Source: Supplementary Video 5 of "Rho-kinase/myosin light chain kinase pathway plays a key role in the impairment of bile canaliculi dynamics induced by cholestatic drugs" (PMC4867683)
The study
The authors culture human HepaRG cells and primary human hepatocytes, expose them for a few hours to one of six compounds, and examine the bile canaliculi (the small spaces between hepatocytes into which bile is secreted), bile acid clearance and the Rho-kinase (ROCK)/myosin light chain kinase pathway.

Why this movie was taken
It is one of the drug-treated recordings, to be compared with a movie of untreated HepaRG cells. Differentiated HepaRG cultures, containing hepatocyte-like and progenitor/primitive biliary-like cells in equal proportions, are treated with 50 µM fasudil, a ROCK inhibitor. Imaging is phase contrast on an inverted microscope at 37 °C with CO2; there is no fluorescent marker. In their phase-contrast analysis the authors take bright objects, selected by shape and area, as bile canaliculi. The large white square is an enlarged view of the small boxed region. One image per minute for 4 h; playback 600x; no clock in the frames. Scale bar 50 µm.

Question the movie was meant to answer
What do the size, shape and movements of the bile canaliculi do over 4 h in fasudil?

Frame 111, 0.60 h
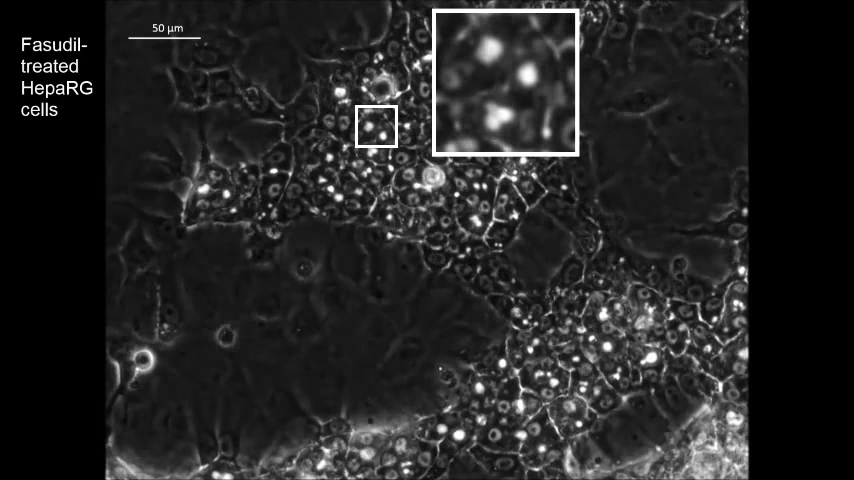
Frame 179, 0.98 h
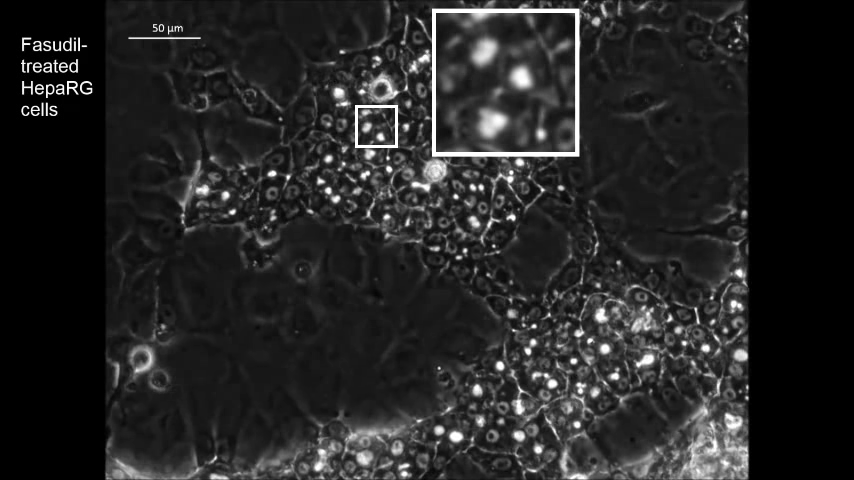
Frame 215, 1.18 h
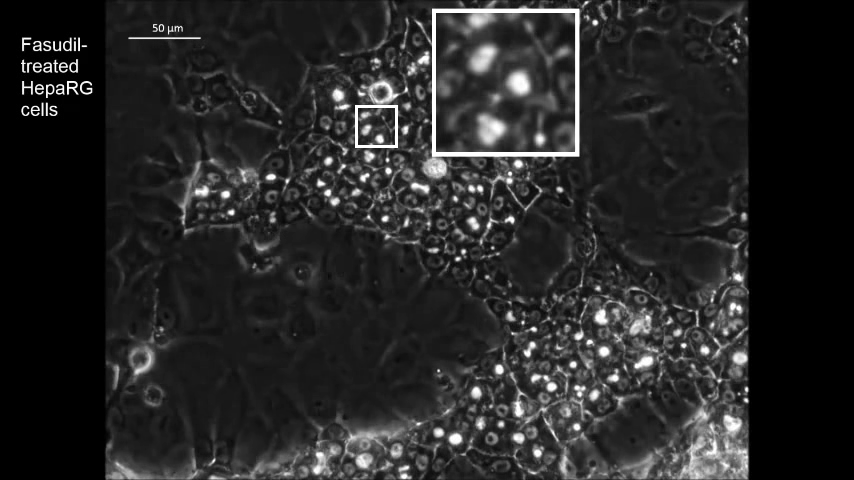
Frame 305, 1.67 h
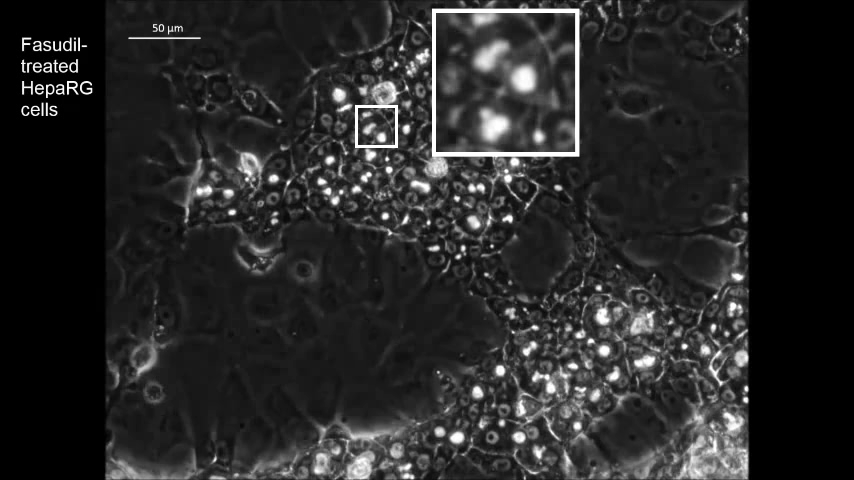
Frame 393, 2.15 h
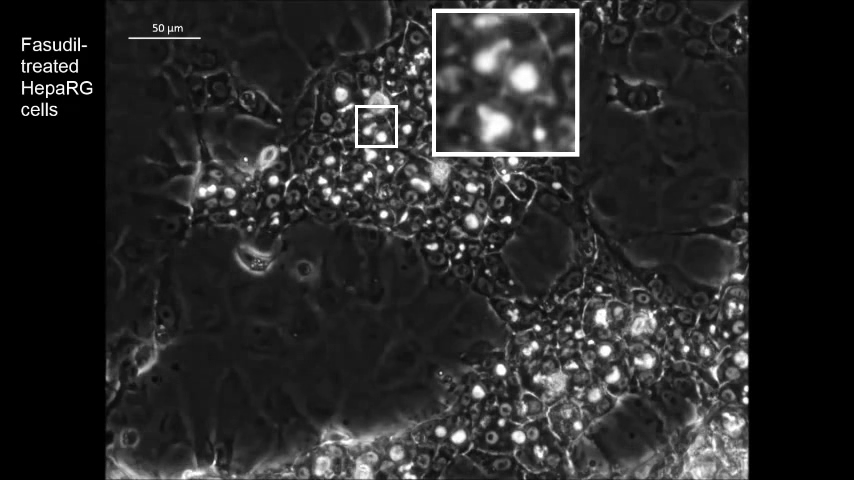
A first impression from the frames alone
Neighbouring lumens may coarsen: a few grow while small or thin ones vanish. Seen: small and thin lumens in the enlarged region disappear early, long bright borders at the upper island's edge fade from about 0.6 to 1.7 h while a nearby angular lumen becomes a large disc, and after about 2.2 h some lumens grow while others shrink without refilling, so the median stalls. Established: when connected fluid cavities are under surface tension, small ones can empty into large ones because pressure is higher in the smaller cavity. Inference: the late divergence could be redistribution of a shared bile pool through narrow connections, not separate local leaks. This would make the plateau in the median misleading, since total luminal area might still rise or stay constant.

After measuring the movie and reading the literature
Liver bile pockets swell without clear coarsening
In one movie of liver cells given the Rho-kinase blocker fasudil, 56 of 67 tracked bile pockets grew between 0.6 and 2.2 h and 12 of 66 shrank later, with no sign that small ones emptied into large ones, although in one touching pair one pocket appears to empty into the other.

What could not be settled comes first. Without a tracer, connection between lumens is untested. After 2.2 h, where the first reader placed the redistribution, my neighbour test would miss exchange half as large as natural fluctuations in 80-88% of simulations. Summed area in that period rises 16%, with a 95% interval of -2 to +32%, so a constant total is not excluded.

Fasudil inhibits Rho-kinase, and the source paper shows lowered kinase activity and almost no myosin light-chain phosphorylation. The proposal was that swelling canaliculi also coarsen, small ones emptying into larger ones.

I stabilised the movie, segmented bright compact lumens and tracked them. The description is partly right. Between 0.6 and 2.2 h, 56 of 67 lumens grow by over 20%; afterwards 37 of 66 grow and 12 of 66 shrink. The median stalls while the upper tail extends. A border at the island's edge fades beside a growing lumen, but the lumen goes on growing after the border has stopped fading.

Size does not predict growth, and late shrinkers come from the larger half more often than the smaller (8 of 33 against 4 of 33). Neighbours do not change in opposite directions; over the whole movie, half-size exchange would have been seen in all simulations. Their late net changes correlate positively. Neighbours of shrinking lumens gain no significant excess, and transfer-like pairs are no commoner nearby than far apart. Against my reading, small tracks are lost more often, the spread of sizes widens, and the 4-min correlation is slightly low (p 0.08).

One of 21 listed touching pairs looks like transfer. Two near-equal lobes become bridged, then within about 20 min one empties as the other swells with nearly constant summed brightness. The joined lumen then shrinks for over an hour. This could equally be one two-lobed lumen relaxing.

The paper reports dilation and lost connections in fasudil, and its lumens retain fluorescent cargo, which speaks against widespread leakage. The nearest work, entacapone in HepaRG cells, describes dilation, later constriction and tight-junction damage. Whether leakage explains the minority that shrink here is untested. Coalescence is a known outcome in lumen theory.

For this one movie, mostly independent swelling fits best; general coarsening is unsupported, and weak late sharing remains open. A tracer placed in one lobe of a touching pair would test it.

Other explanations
1. Population-wide coarsening, small into large through narrow links: about 0.08. Against: late shrinkers 4 of 33 small and 8 of 33 large; no neighbour anticorrelation; transfer-like ordered pairs 3 of 40 at <14 px and 785 of 8666 at >80 px; the paper states connections between saccular and tubular canaliculi are lost in fasudil. For: small tracks lost more often, widening spread, late summed area compatible with constancy, poor late power.
2. Weak or slow late sharing among some lumens: about 0.2, not excluded because of the late power.
3. For the one pair, true joining or transfer between two lumens: about 0.5. For: visible bridge, opposite changes, sum kept within about 8%. Against: n = 1; phase brightness is not volume; one two-lobed lumen relaxing would look the same. Other touching pairs persist, e.g. (340,188)-(333,181), or separate again, (530,344)-(542,341).
4. The fading border drained into the nearby disc: about 0.1. Against: the disc grows from 97 to 170 px after the border is flat; the border may be a cell contact.
5. Occlusion or track loss for a given vanished lumen: about 0.3. Round cells cover (550,370) and (372,80).

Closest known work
Nearest: PMC8272035 (passages opened): HepaRG time-lapse with entacapone, acting through the same myosin pathway; canaliculi dilate over 0-3 h and later constrict, with tight-junction disruption. Same: dilation followed by loss. Different: drug, 48 h scale, and no neighbour comparison in the passages read.
PMC4867683 (source; opened): same movie, dilation and lost connections; no neighbour fates.
PMC8445475 (passages opened): theory in which connected lumens coarsen, reverse, coalesce or collapse; pumping favours coalescence. Same kind of event as the one pair; no liver test in the passages read.
PMC9930133 (abstract and a few passages): contractile bulkheads across canaliculi; a possible reason for two-lobed lumens.
PMC4743477 (passages opened): repeated swelling and collapse of canaliculi in mouse hepatocytes.
Left as new: one uncertain transfer-like pair, and a mostly negative neighbour test.

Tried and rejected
Neighbour correlation with injected-exchange controls (null, but weak after 2.2 h); size-dependent fate; neighbour gain at shrink episodes; transfer-like pair rate against distance; border-to-disc drainage; threshold sensitivity; summed-area bootstrap (late constancy not excluded, so my first statement that area is not conserved is narrowed to before 2.2 h). Candidate transfers at (538,340), (550,370) and (517,160) viewed and not accepted; three hits in the untreated movie viewed and not accepted.

